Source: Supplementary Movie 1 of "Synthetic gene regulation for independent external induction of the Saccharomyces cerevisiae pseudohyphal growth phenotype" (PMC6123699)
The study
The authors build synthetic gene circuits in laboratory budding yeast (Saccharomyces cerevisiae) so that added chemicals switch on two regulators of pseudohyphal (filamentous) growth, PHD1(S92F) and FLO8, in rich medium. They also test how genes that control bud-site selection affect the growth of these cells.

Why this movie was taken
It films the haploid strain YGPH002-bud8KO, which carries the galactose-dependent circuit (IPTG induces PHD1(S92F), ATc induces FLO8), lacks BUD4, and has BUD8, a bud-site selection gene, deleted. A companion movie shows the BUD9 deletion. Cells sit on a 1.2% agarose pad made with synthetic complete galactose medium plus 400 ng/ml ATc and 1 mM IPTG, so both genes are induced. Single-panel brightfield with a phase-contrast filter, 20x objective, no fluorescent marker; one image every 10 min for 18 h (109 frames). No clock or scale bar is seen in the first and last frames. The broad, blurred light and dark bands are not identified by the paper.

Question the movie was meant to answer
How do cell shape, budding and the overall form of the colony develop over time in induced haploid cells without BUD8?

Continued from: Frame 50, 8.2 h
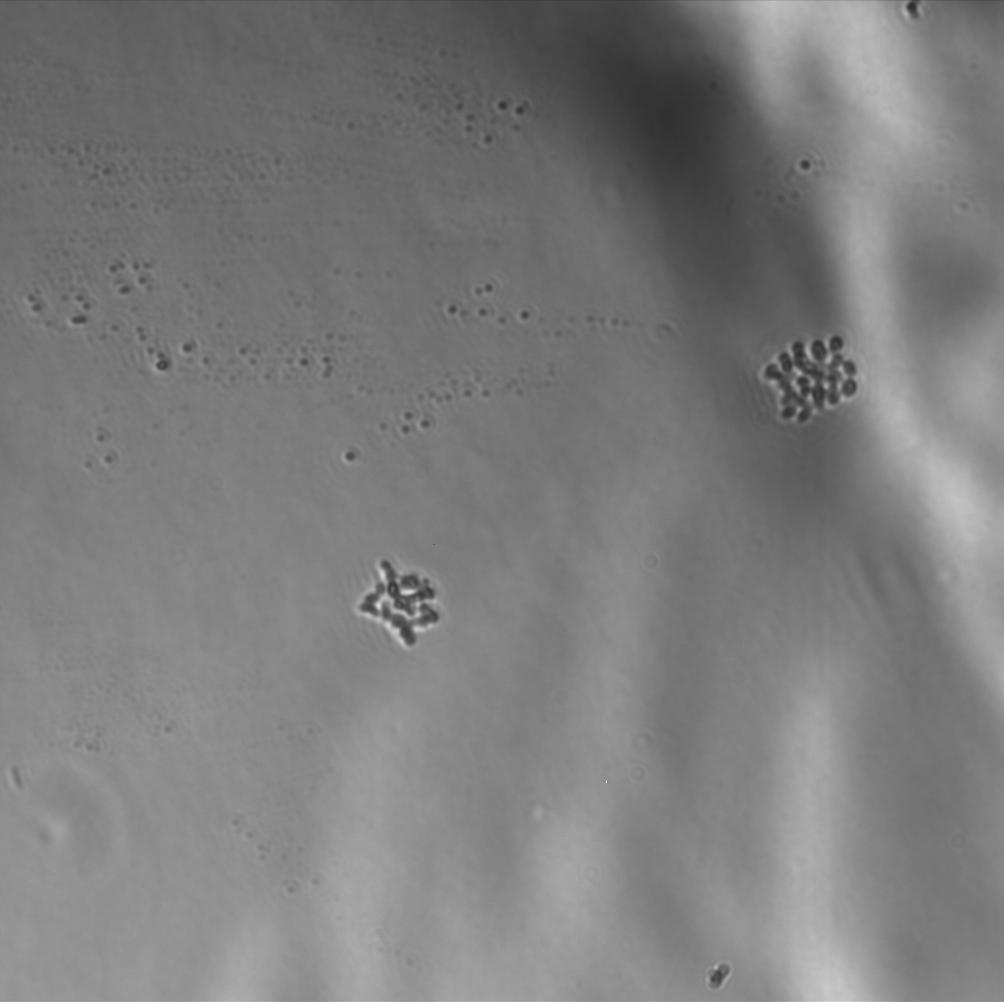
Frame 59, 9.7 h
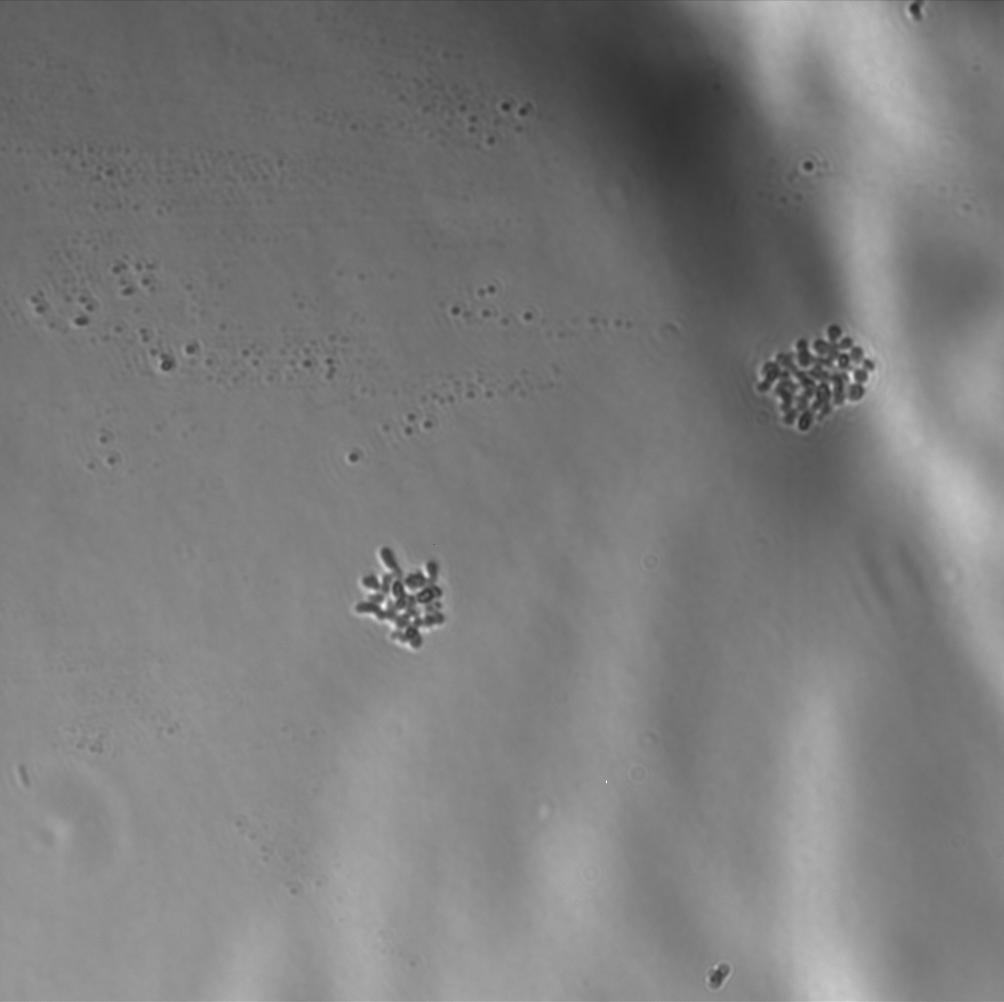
The two clusters continue to diverge: one widens by packing in new cells, while the other extends short arms. Beside the bright band, small buds appear on the band-facing rim from about 8.7 h and enlarge, bringing the cluster to roughly 35 visible lobes, still round to oval. New cells also fill the interior, so the compact form fits budding toward neighbours without Bud8.

In the central cluster, one arm lengthens and thickens into a club. From about 8.5 h a narrowing separates its smooth outer part, about twice as long as wide, from a thinner, paler base. The outer part is probably a single elongated cell, as prolonged tip growth under PHD1(S92F) would make, and the base probably the small lobe from which the arm grew. If so, that lobe budded at the end away from its own neighbour, a distal-looking event despite the loss of Bud8, although a change in focus along one tilted cell could look similar. A second arm emerges nearby by about 9.0 h, and retained attachment may preserve the gaps between arms. The cluster spreads only modestly, and a few cells in both groups now have bright centres and dark rims, suggesting that some are lifting out of the focal plane as crowding increases. Spread may therefore underestimate growth.

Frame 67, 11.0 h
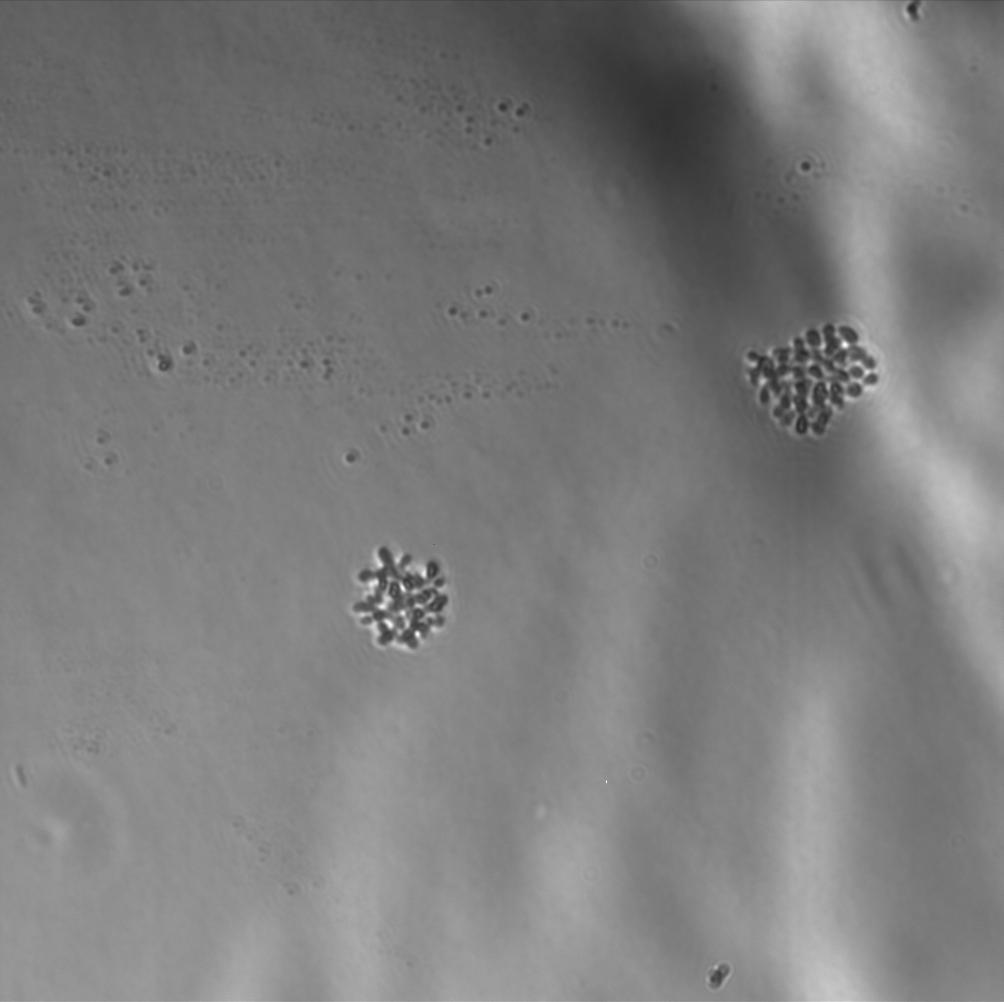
The central cluster fills in rather than sending its older arms further out. From about 9.8 h new lobes appear beside and between the arms, and by 11.0 h the star has become a rounder, knobbly rosette whose footprint gains only about a quarter. The club-shaped arm reaches no farther, but its outer part stays smooth and straight, so it still reads as one elongated cell and its growth has probably ended. Its tip stays bare. Instead a small bud appears beside its narrow base at about 10.0 to 10.3 h and by 11.0 h is a short, narrow rod. This is where a proximal cue would place a bud without Bud8, although the base lobe or another neighbour could be the parent. The rod shape suggests that PHD1(S92F) is prolonging tip growth in this bud. Slow separation or Flo11 adhesion is probably holding daughters in place.

The group beside the bright band keeps dividing, reaching roughly 45 visible lobes. Buds on the band-facing rim swell, and small buds form on the opposite side from about 10.3 h, still short at 11.0 h. Its cells remain round to oval, so growth continues but the colony spreads as a compact sheet.

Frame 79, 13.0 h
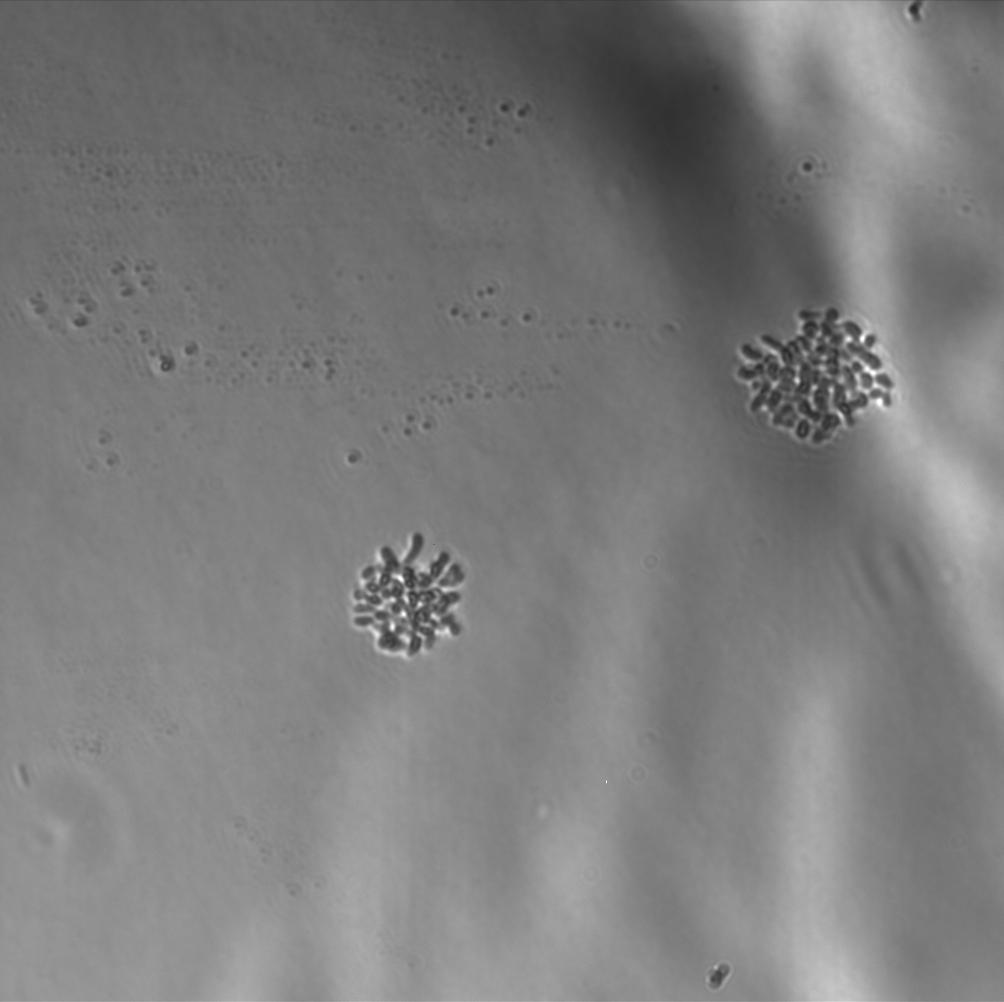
Filamentous growth now becomes more convincing, and it appears in both active clusters. In the central cluster, the short rod beside the base of the club-shaped arm lengthens steadily and about doubles in length by 13.0 h, becoming a slightly curved projection about three times as long as wide, with no clear constriction. Its continuous growth from a small bud makes one elongated bud or cell the best reading. That growth has lasted nearly three hours, longer than the early two-hour cycle, which fits the prolonged budded period of pseudohyphal cells [PMC4671653]. Shorter rod-like cells now fringe much of the rim. Beside the bright band, a bud on the side facing away from the band becomes a rod from about 11.3 h, others follow after 12.0 h, and small lobes extend another edge, giving perhaps 65 visible lobes in all.

This suggests that PHD1(S92F) is prolonging tip growth in newer buds, and that the compact cluster was delayed rather than unresponsive. Elongation evidently does not need Bud8. The rods point outward, where there is free space, but no long chains form, so repeated distal budding is still not shown.

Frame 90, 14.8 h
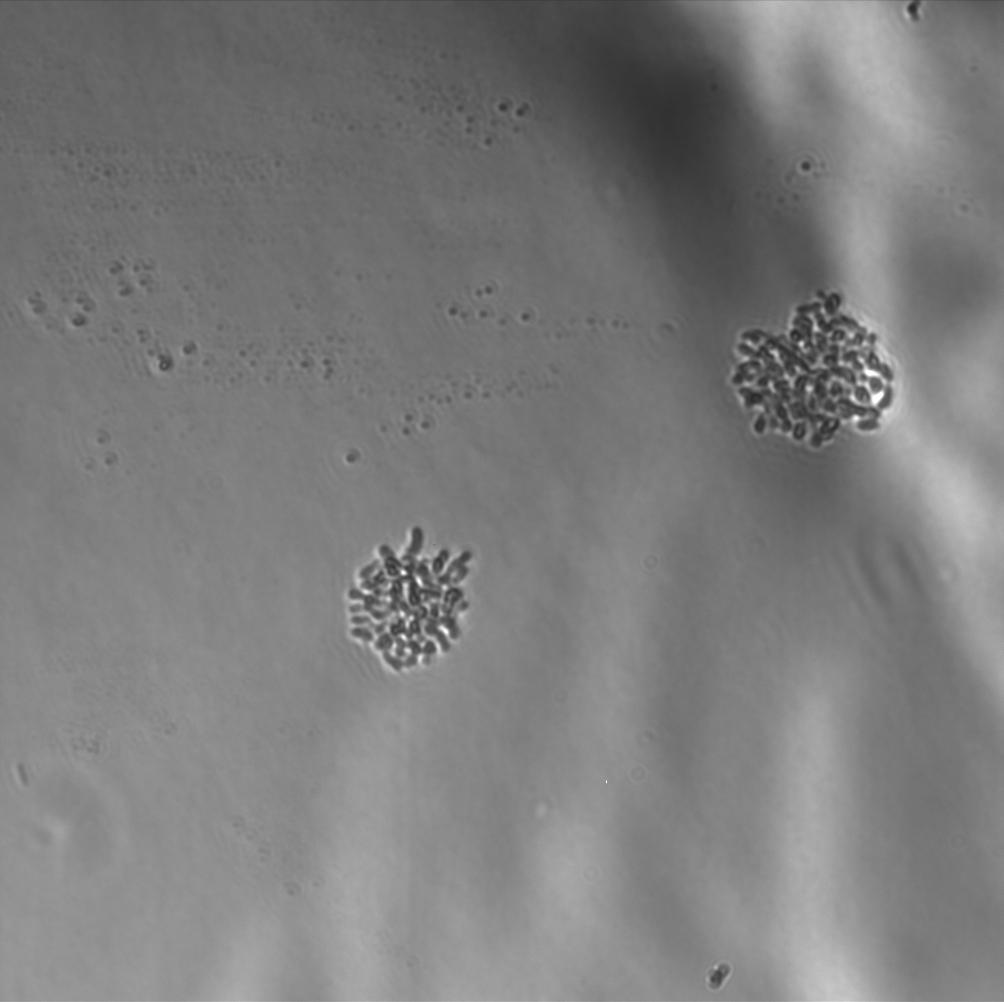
Growth continues mainly by infilling, and the outward rods do not become chains. Beside the bright band, new and enlarging cells close the gaps between the rods, so the fringe seen at 13.0 h merges into a denser mass while the cluster's footprint grows by about a quarter. A long curved cell, or two joined end to end, appears along the band-facing rim by 14.5 to 14.8 h, so tip growth is probably still being prolonged there. Overlapping outlines suggest that crowded cells are stacking, so spread again understates growth.

The central cluster's long projection lengthens a little until about 13.7 h, then stops, and shows no clear bud at its tip. Its growth has probably ended, and the bare tip fits the loss of the distal cue Bud8, though about one hour without growth is a short test. Cells instead appear along the opposite edge from about 14.0 h, and a side arm reaches farther out. Against a strict proximal rule, small lobes appear at the outermost end of the band-side cluster at 14.8 h, but that parent's birth pole is unknown.

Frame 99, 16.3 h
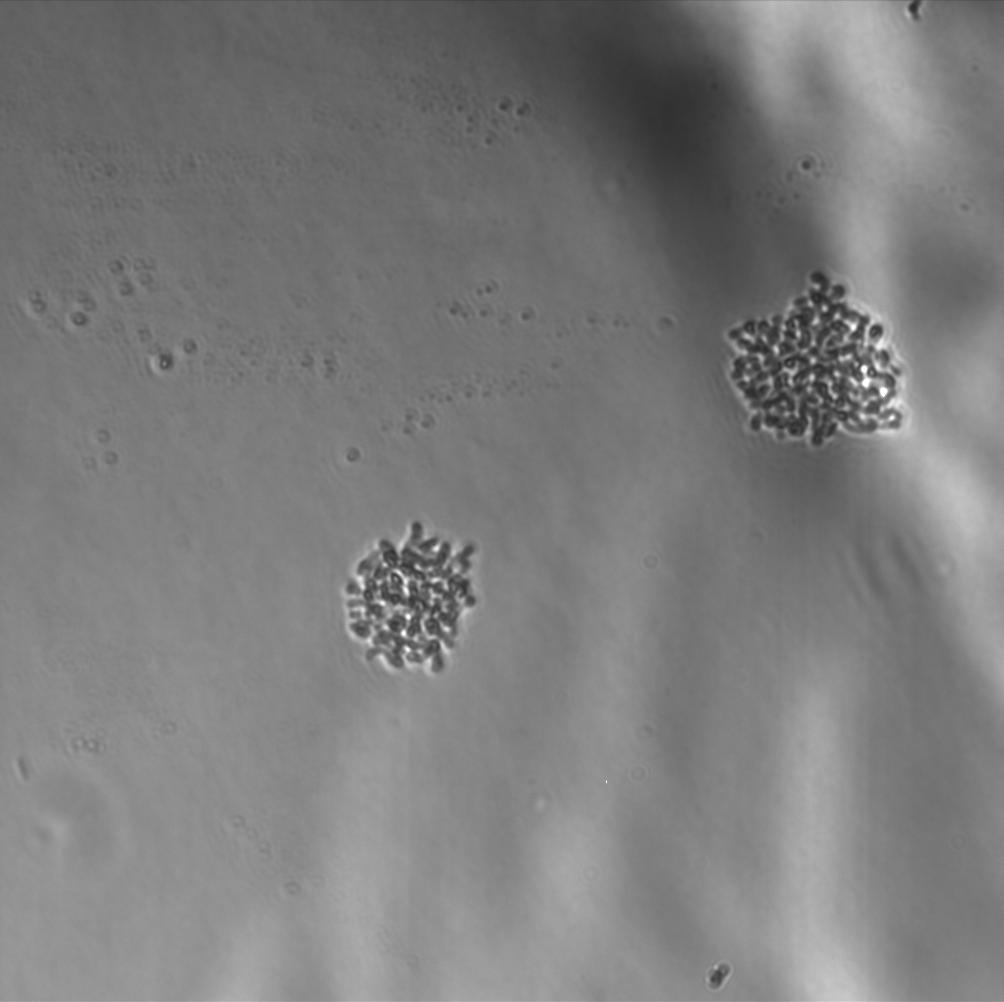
Both clusters keep dividing, and most new cells thicken the existing mass rather than starting filaments. Beside the bright band, cells fill the notch along the upper edge and the interior becomes denser, with some outlines overlapping. The small lobes at the outermost end swell into a short knob of round to oval cells, confirming real budding at an outer site, though the birth poles are still unknown. By 16.0 to 16.3 h a rod-like tip also pushes out at the band-side corner. PHD1(S92F) therefore probably still prolongs tip growth in some buds, but elongation remains uneven.

In the central cluster, the long projection reaches little farther and still has no clear bud at its tip, while a lobe appears beside its base at about 15.5 h and new angled cells then fill the space there. That strengthens the case for proximal budding without Bud8, although neighbours could be the parents. Short rods appear on the opposite edge. Slow separation or Flo11 adhesion may be holding the daughters together.

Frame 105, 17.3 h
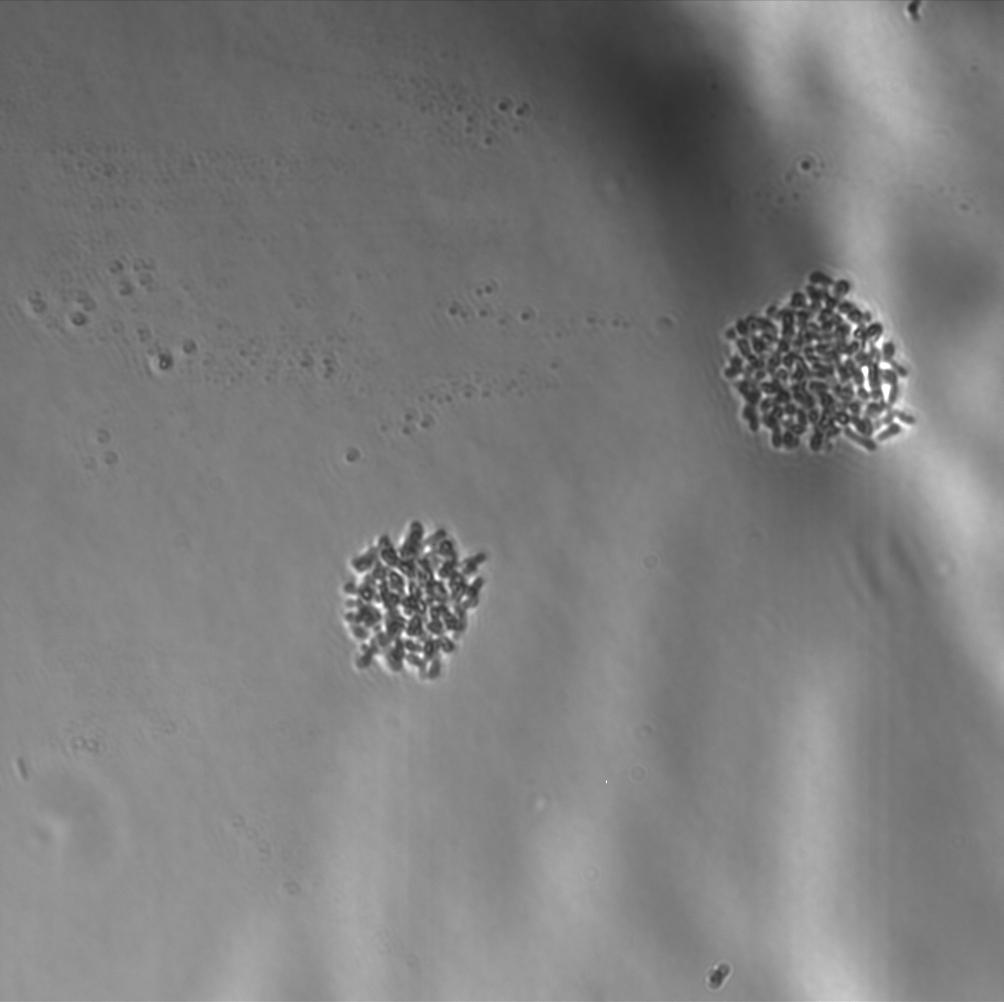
Elongated growth becomes clearest at the outer rim, while the clusters still enlarge mainly as dense masses. At the band-side corner, the single rod-like tip gives way by 17.0 to 17.3 h to several straight, narrow rods that splay outward with gaps between them. Prolonged tip growth under PHD1(S92F) probably shapes these cells, and crowding may help push them apart. They lie in a fan rather than in end-to-end chains, the form expected if long daughters bud near their mothers without Bud8, although their birth poles cannot be traced. Elsewhere on this cluster, cells fill the lower edge and overlap, probably in more than one layer.

In the central cluster, the long projection has thickened without reaching farther, probably because another cell now lies alongside it; its tip still bears no clear bud. The side arm does extend farther, and angled rods stand out on the rim, so elongation remains local.

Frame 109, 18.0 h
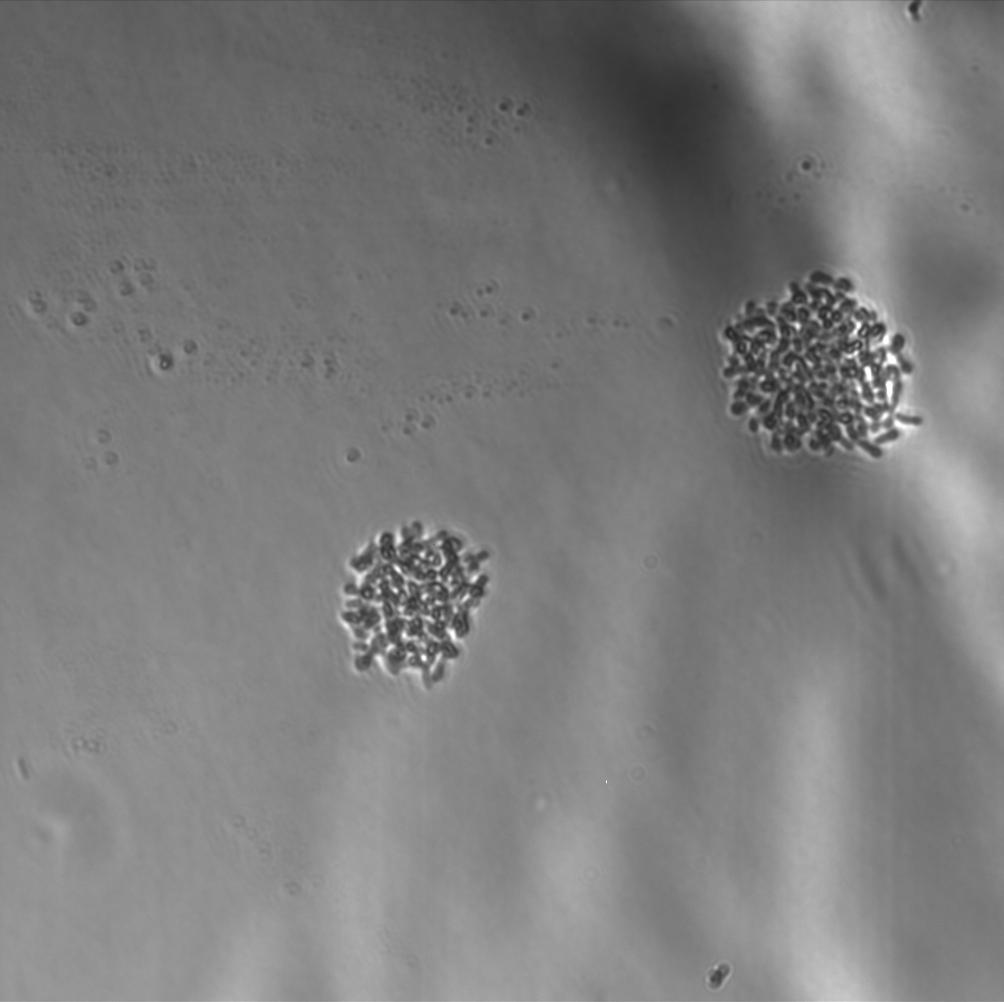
The induced cells are still growing and elongating at 18 h, but into dense, knobbly clusters rather than spreading filaments. Beside the bright band, the splayed rods reach slightly farther out, and cells swell along the rim on both sides. Overlapping outlines inside suggest continued stacking. In the central cluster, two short rods diverge from the lower edge by 18.0 h, probably a further product of prolonged tip growth.

The central cluster's long projection no longer stands out as one smooth rod: small lobes now lie at its outer end. They could be distal buds or the ends of crowded neighbours, so the earlier argument from a bare tip is weaker.

Overall, cells without Bud8 can elongate and stay together, but no long end-to-end chains form. Budding toward mothers, with Flo11 adhesion or slow separation, probably explains this. The companion movie supports that reading: most groups of cells lacking BUD9 but keeping BUD8 grow end-to-end chains of long cells, although one group there stays compact.

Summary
Haploid yeast grow by sending secretion to one cortical site, building a bud there and repeating. Galactose, IPTG and ATc should induce PHD1(S92F), which promotes long buds, and FLO8, which supports Flo11 adhesion; without Bud8 the distal landmark is missing. Two founder pairs grow. One has a new bud by 0.5 h, and both are starting buds at 1.2 h. Both groups reach six or seven lobes by 3.5 h and twelve to fifteen by 5.8 h, close to a two-hour cycle, with round to oval cells. By 8.2 h the central cluster is a star with short arms and the other a compact sheet. One arm becomes an elongated cell by 9.7 h, and the star fills in by 11.0 h. A bud at that arm's base, begun near 10 h, then grows for more than three hours into the longest rod seen; rods appear beside the band from about 11.3 h. Most later growth packs and probably stacks cells. At 18.0 h both clusters are dense, with short rods at the rim.

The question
The movie answers this partly. It shows clearly that induced haploid cells without Bud8 keep budding, that some elongate, and that the colony becomes a dense, knobbly cluster instead of spreading filaments. The frames from 8.2 h (star versus compact sheet), 13.0 and 14.8 h (outward rods) and 18.0 h (splayed rods on dense clusters) show this best. It does not show where most cells bud, because birth poles and parents cannot be traced through crowding. The bud at the base of an elongated arm favours proximal budding, but outward early buds, a distal-looking event in that same arm near 8.5 h and lobes at an outermost end at 14.8 h show that any such rule is not strict. The companion movie of cells lacking BUD9, which keep BUD8, is the useful comparison: most groups there show long cells and end-to-end chains by about 8 h, though one stays compact. That supports a role for Bud8 in making chains, if conditions were the same. With only two groups here and no uninduced control, elongation itself cannot be assigned to induction.

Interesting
First, the two clusters differ at 8.2 h although they share genotype and medium, then become more alike. Uneven circuit expression or local pad conditions could explain this. The difference is clear, the cause a guess; fluorescent reporters for both regulators with lineage tracking would test it.

Second, elongation is late. One elongated cell forms at 8 to 10 h, and rods appear in both clusters only from about 11 h, mostly at the rim, whereas most BUD9-deleted groups have rods by about 6 h. Regulators may need to accumulate, or space and nutrients may favour rim cells; crowding could also hide interior rods. I am moderately sure of the delay. Pre-inducing cells before plating, and growing them uncrowded in a microfluidic chamber, would separate these.

Third, cluster footprint expands more slowly late: its doubling time lengthens from about 2.6 h at 6 to 8 h to 5 or 6 h after 14.8 h, when the band-side cluster gains about half in area by 18.0 h. Stacking, nutrient limits or longer cycles could contribute. The slowing is fairly sure, the cause open; z-stacks with a nuclear marker would give true cell numbers and cycle times.

